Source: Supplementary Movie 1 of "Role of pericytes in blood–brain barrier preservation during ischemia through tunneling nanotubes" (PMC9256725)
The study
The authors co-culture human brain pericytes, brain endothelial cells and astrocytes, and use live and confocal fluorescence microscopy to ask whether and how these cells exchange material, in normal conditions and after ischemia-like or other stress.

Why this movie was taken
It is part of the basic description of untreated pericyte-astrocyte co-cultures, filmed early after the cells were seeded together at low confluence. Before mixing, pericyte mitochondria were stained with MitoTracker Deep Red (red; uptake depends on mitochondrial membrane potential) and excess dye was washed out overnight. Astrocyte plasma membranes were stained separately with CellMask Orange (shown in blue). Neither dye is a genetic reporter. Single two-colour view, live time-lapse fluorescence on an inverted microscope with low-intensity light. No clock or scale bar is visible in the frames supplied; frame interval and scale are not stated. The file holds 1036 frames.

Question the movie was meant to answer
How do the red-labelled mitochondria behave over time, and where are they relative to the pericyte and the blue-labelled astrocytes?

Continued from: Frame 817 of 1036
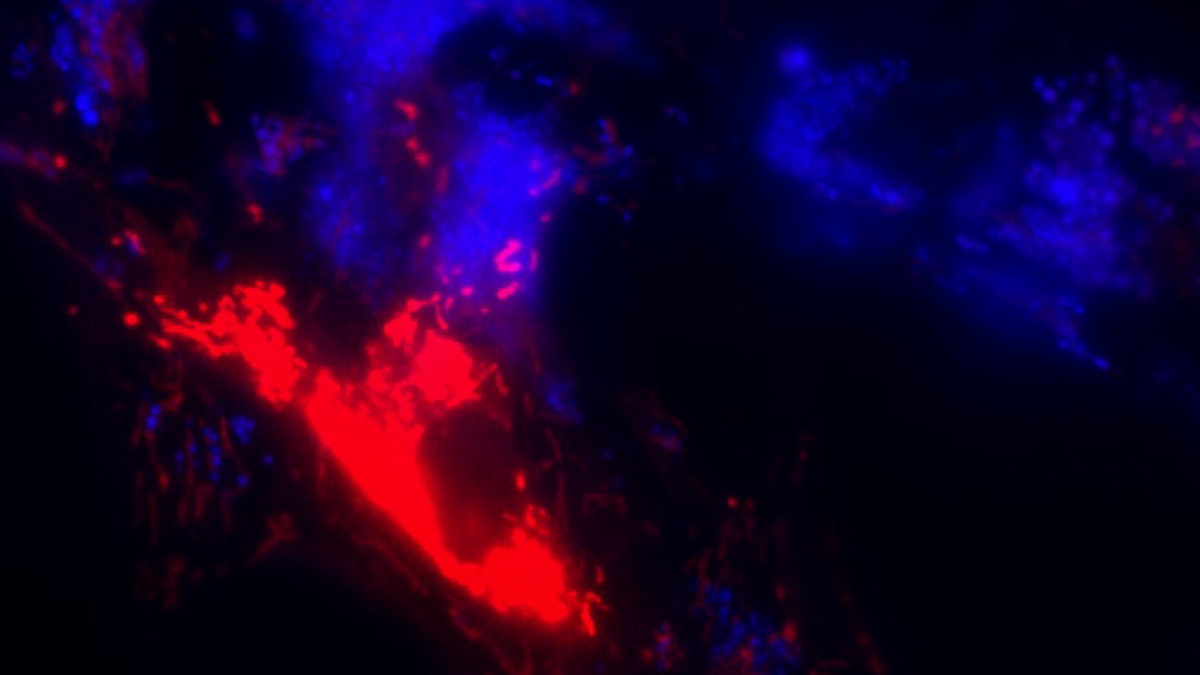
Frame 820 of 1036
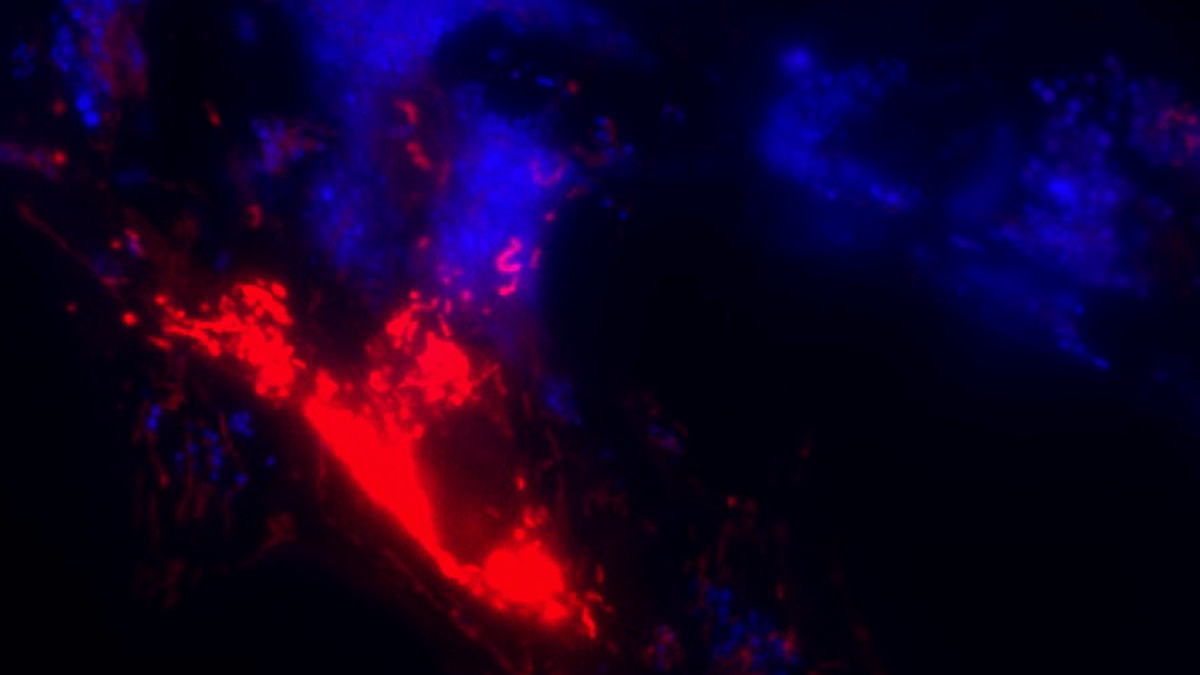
The pericyte keeps its mitochondria where they were over this very short step, while individual ones outside the store bend and change contacts. At the astrocyte's margin, the S-shaped mitochondrion keeps its curl, and the short rod at its inner end swings upright until the two almost touch. They could be about to fuse or merely lie close together. Farther out, a slanted rod bends into a shallow cup, and two neighbouring dots in the file become one elongated element. Such bending in place suggests flexible mitochondria tugged by motors or cytoskeleton, with no step deeper into the astrocyte.

The cap facing the astrocyte, the opposite arm and the far-pole mass all look more granular, with gaps between short pieces. Both dyes dim together, so lower glare probably reveals existing gaps rather than sudden fission or depolarization. My last note therefore probably overstated how tightly the cap had packed: at least some of its mitochondria remain separate.

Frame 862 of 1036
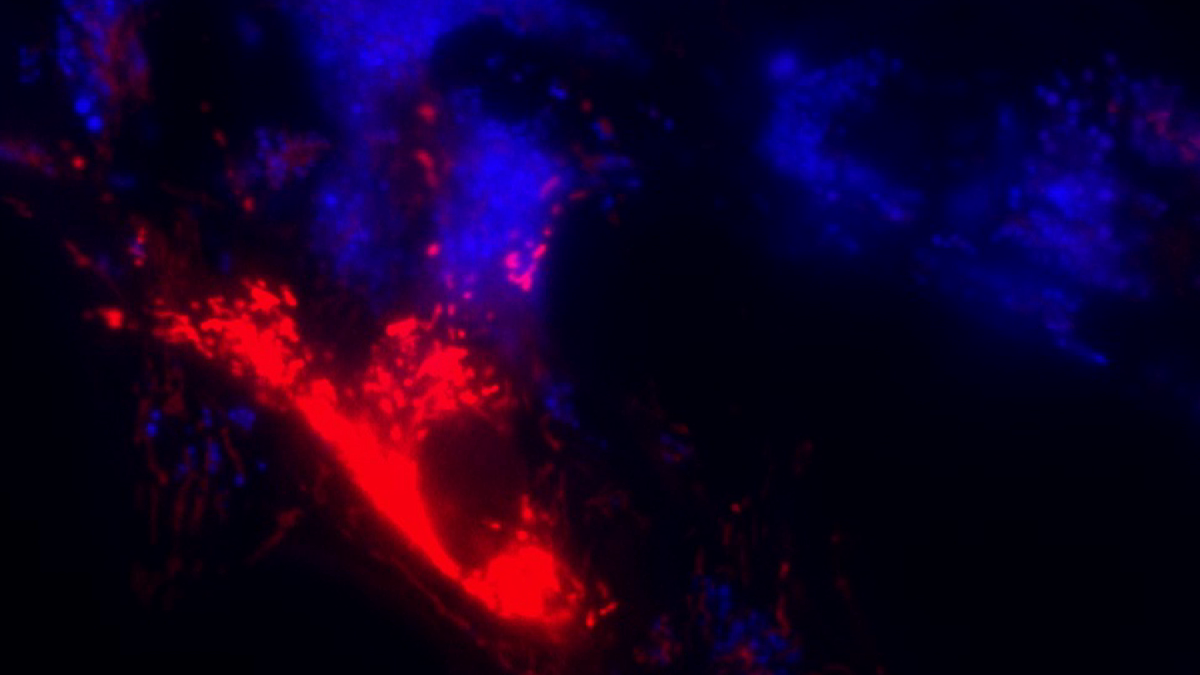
The pericyte repeats the shuttle around its nucleus. The parked short rod leaves the far-pole side, moves along the nucleus's free margin and reaches the border of the astrocyte-facing cap, where a thin strand briefly seems to link it to the store. It then reverses, runs back down the same margin and merges with the far-pole mass. Two out-and-back trips along one line suggest a mitochondrion switching motors on a fixed microtubule track. It stays within the pericyte's own store, so this is internal redistribution rather than export. Another small mitochondrion appears over the nuclear area, probably above or below the nucleus, and ends near the far-pole mass.

At the astrocyte's margin, the S-shaped mitochondrion opens out, meets the neighbouring rod and forms a Y that persists briefly before shortening into a compact hook beside a separate rod. Fusion then fission would fit, but so would crossing and parting. It gets no deeper into the astrocyte.

The cap loosens into distinct short rods and dots, supporting the view that its mitochondria were separate. On the opposite side, outlying rods reach outward, then gather into a compact clump.

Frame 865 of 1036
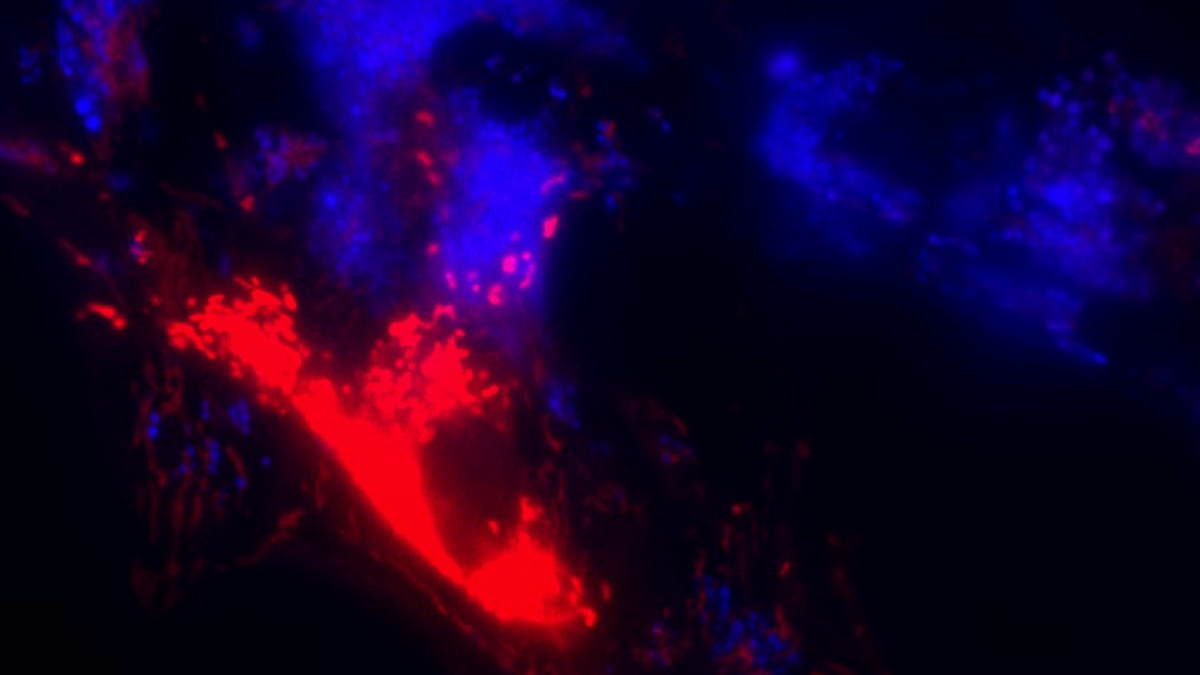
The pericyte breaks up the compact hook at the astrocyte's margin and spreads its pieces along that edge. The hook first opens into a dot and a U-shaped element, then parts into separate dots and a short curved rod, one piece ending nearer the pericyte's soma. The rod beside it compacts and shifts slightly outward along the margin. Fission followed by motor-driven separation would fit, though the hook may have been several touching mitochondria that simply came apart. The pieces scatter in opposite directions while the astrocyte barely moves, so this is local dispersal with no evidence of uptake. Both dyes brighten abruptly at the start and more changes here than in an ordinary step, so filming may have been interrupted and the break-up may have been slower than it looks.

Elsewhere short rods trailing from the far-pole mass draw in and join its edge. On the opposite side, the outlying clump loosens into short curved rods and the arm's tip recedes a little, so that clumping was brief. The cap's base and the far-pole edge look more continuous, but the brighter glare and close packing prevent calling this fusion.

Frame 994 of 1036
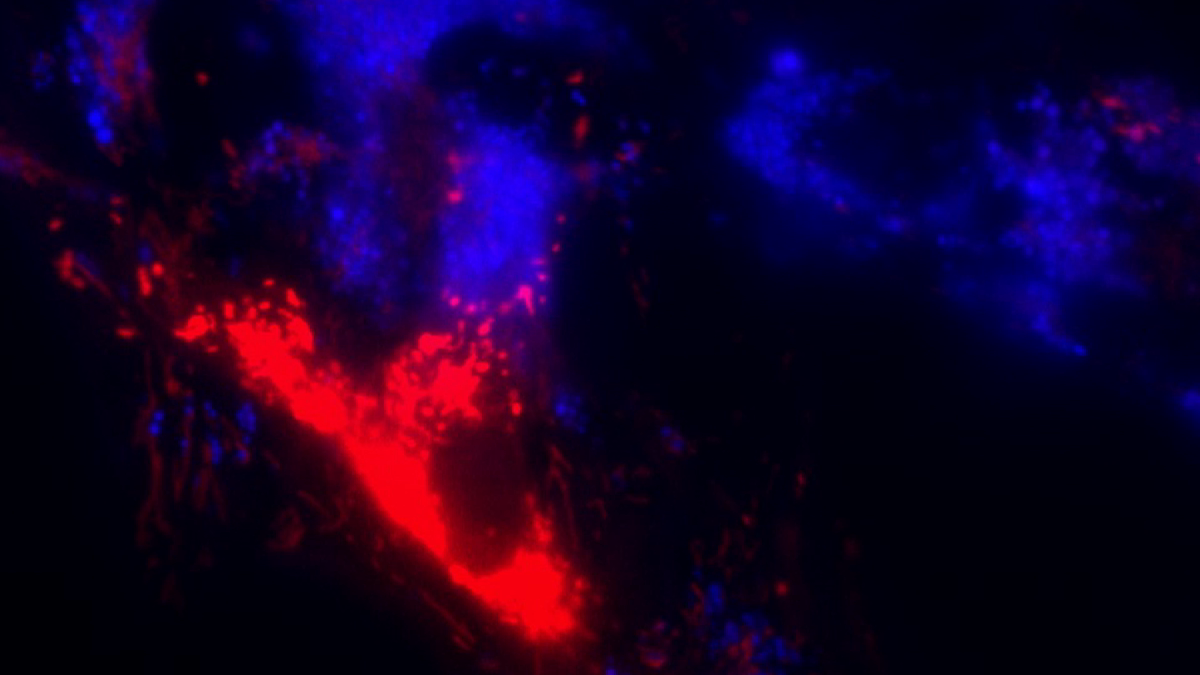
The pericyte gathers its scattered outer mitochondria again instead of sending them deeper into the astrocyte. The hook's pieces soon draw back together into one bright cluster low on the astrocyte's margin, and the rod that had moved out along the astrocyte's flank returns to meet it, leaving a few dots behind. The cluster later sheds small dots but remains the largest piece there. Reversible contact or fusion fits better than permanent fragmentation, and dynein may drive the return. A row of dots and short rods meanwhile bridges the gap between the astrocyte-facing cap and the outer group, so the two populations are not isolated.

The cap's base loosens into separate pieces, while the opposite arm rejoins the main mass as its tip sheds a clump and dots outward. The far-pole mass draws off the nucleus, exposing its oval. Fading of the pericyte's MitoTracker signal, with CellMask steady, also helps separate pieces become visible.

A weakly labelled thread beside the pericyte curls into a ring, perhaps bending or an early stress response. At the distant astrocyte, labelled bodies move in from the field's edge across its granular CellMask, while the main membrane patch hardly shifts. They are probably mitochondria travelling within some cell there; nothing shows which cell supplied them.

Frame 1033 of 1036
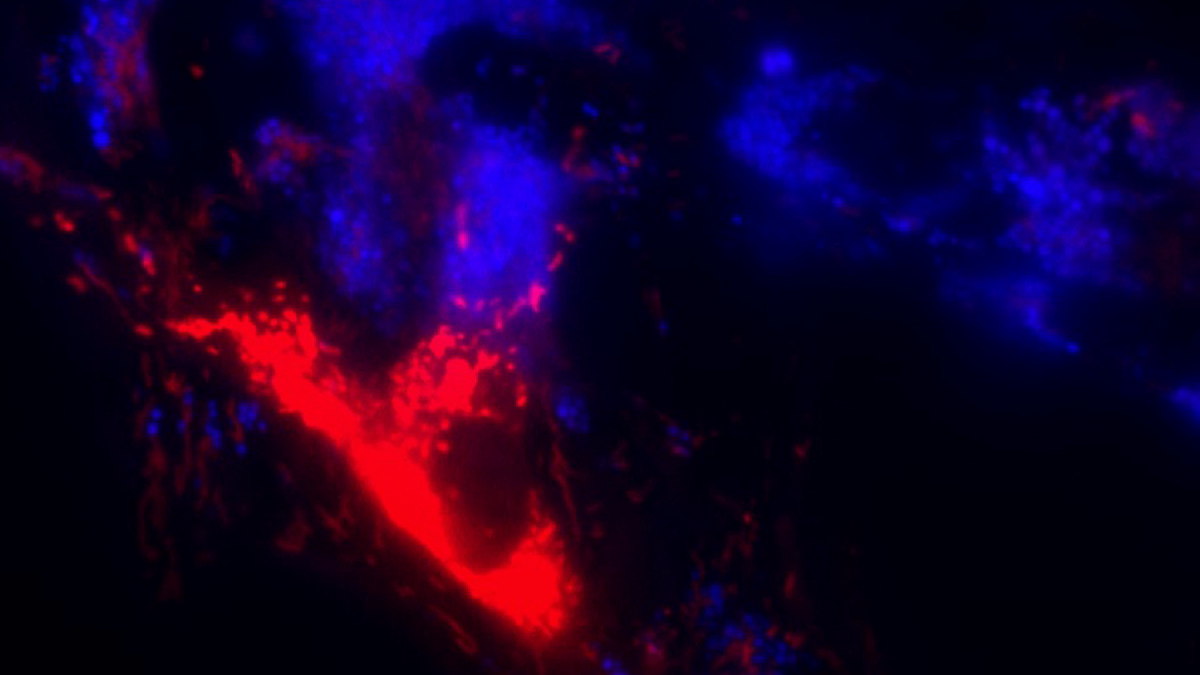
The pericyte ends the recording still remodelling its mitochondria around a persistent perinuclear store. Over the nearest astrocyte, two separate dots draw together into an upright rod that lasts through the later part of the interval. Fusion or end-to-end contact could explain this, and the rod ends nearer the pericyte's soma. It lies well within the CellMask signal, but this view still cannot show whether it is inside the astrocyte. Along the astrocyte's lower margin, scattered dots line up into a beaded file with a few short rods, consistent with movement along a shared process or track.

On the opposite side, the detached clump joins the arm, giving it a pointed tip, while outlying rods shift along that path. The cap stays granular, with loose dots near the nucleus. In the distant astrocyte's labelled cluster, some granules give way to a curved element, favouring mitochondria over free dye, though their origin remains unknown.

Overall, the movie shows reversible redistribution and close overlap with astrocytes, but no demonstrated transfer.

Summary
The pericyte keeps most of its MitoTracker-labelled mitochondria in a store beside its nucleus and continually exchanges smaller units around the edges. Kinesin- and dynein-driven transport, with fission and fusion, probably drives this; no motor or microtubule is labelled. At frame 1, rods already lead from the store toward the nearest astrocyte. By frame 430, a gap separates the outer group, which lies against the astrocyte's CellMask-labelled margin. Far-pole mitochondria spread around frame 430, gather by 559, loosen by 688 and compact again by 817. From about 175 to 230, one mitochondrion runs along the nucleus to near the far pole and stops. A short rod later makes two return trips along the same margin, almost reaching the astrocyte-facing cap at about 775 and again at about 835, each time going back to the far pole. At the astrocyte's margin, a Y-shaped element becomes a hook by 862, scatters by 865 and regathers by about 885. By 1033, dots there form a beaded file, while the main store persists. Its saturated area falls by more than half over the movie while CellMask brightness holds, so bleaching, dye loss, lower potential or a thinner cell is also uncovering single mitochondria. Cells also shift, so not all displacement is organelle transport. The frames carry no clock or known interval, so speeds cannot be given.

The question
The movie answers this partly. It shows clearly that pericyte mitochondria are mobile, change shape reversibly and stay mostly beside the nucleus (frames 1, 430, 703, 862, 1033). Some travel both toward and away from the astrocyte-facing side, and turn back within the pericyte. A minority lie beyond the store and overlap the nearest astrocyte's CellMask signal, especially at 430, 703 and 1033. They probably occupy a pericyte process, but its membrane is unlabelled. Label also lies near the distant astrocyte, from an unknown source. A single view cannot separate inside from above or below, and no mitochondrion is seen crossing a membrane. Transfer is neither shown nor excluded.

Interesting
First, dim threads beside CellMask granules become more evident, roughly doubling on one side of the pericyte by about frame 417. Dye leaking from pericytes into other cells' mitochondria could explain this; so could focus or cell movement. In astrocyte-neuron cultures, MitoTracker Deep Red passes between cells without mitochondria (PMC13030966). I am moderately confident the threads are mitochondria, but unsure of the label's source. Pericytes expressing a mitochondrial fluorescent protein, plus a conditioned-medium control, would test leakage.

Second, mitochondria linger at the astrocyte's margin from about 430 onward while changing shape, and regather there after scattering. The pericyte may anchor them at a contact site, or a narrow process may simply confine them. Persistence is clear; anchoring is speculative. Membrane-labelled pericytes, three-dimensional imaging and comparison with contact-free processes would distinguish these.

Third, one short rod repeatedly shuttles along the same nuclear margin, parking near the far pole between trips. A fixed microtubule track with motor switching is likely, since TRAK adaptors can carry both motors (PMC10011603), but the track is unseen. Microtubule labelling, then nocodazole or dynein inhibition, would test it, and would also show whether the one-sided store is centred on the microtubule-organizing centre.

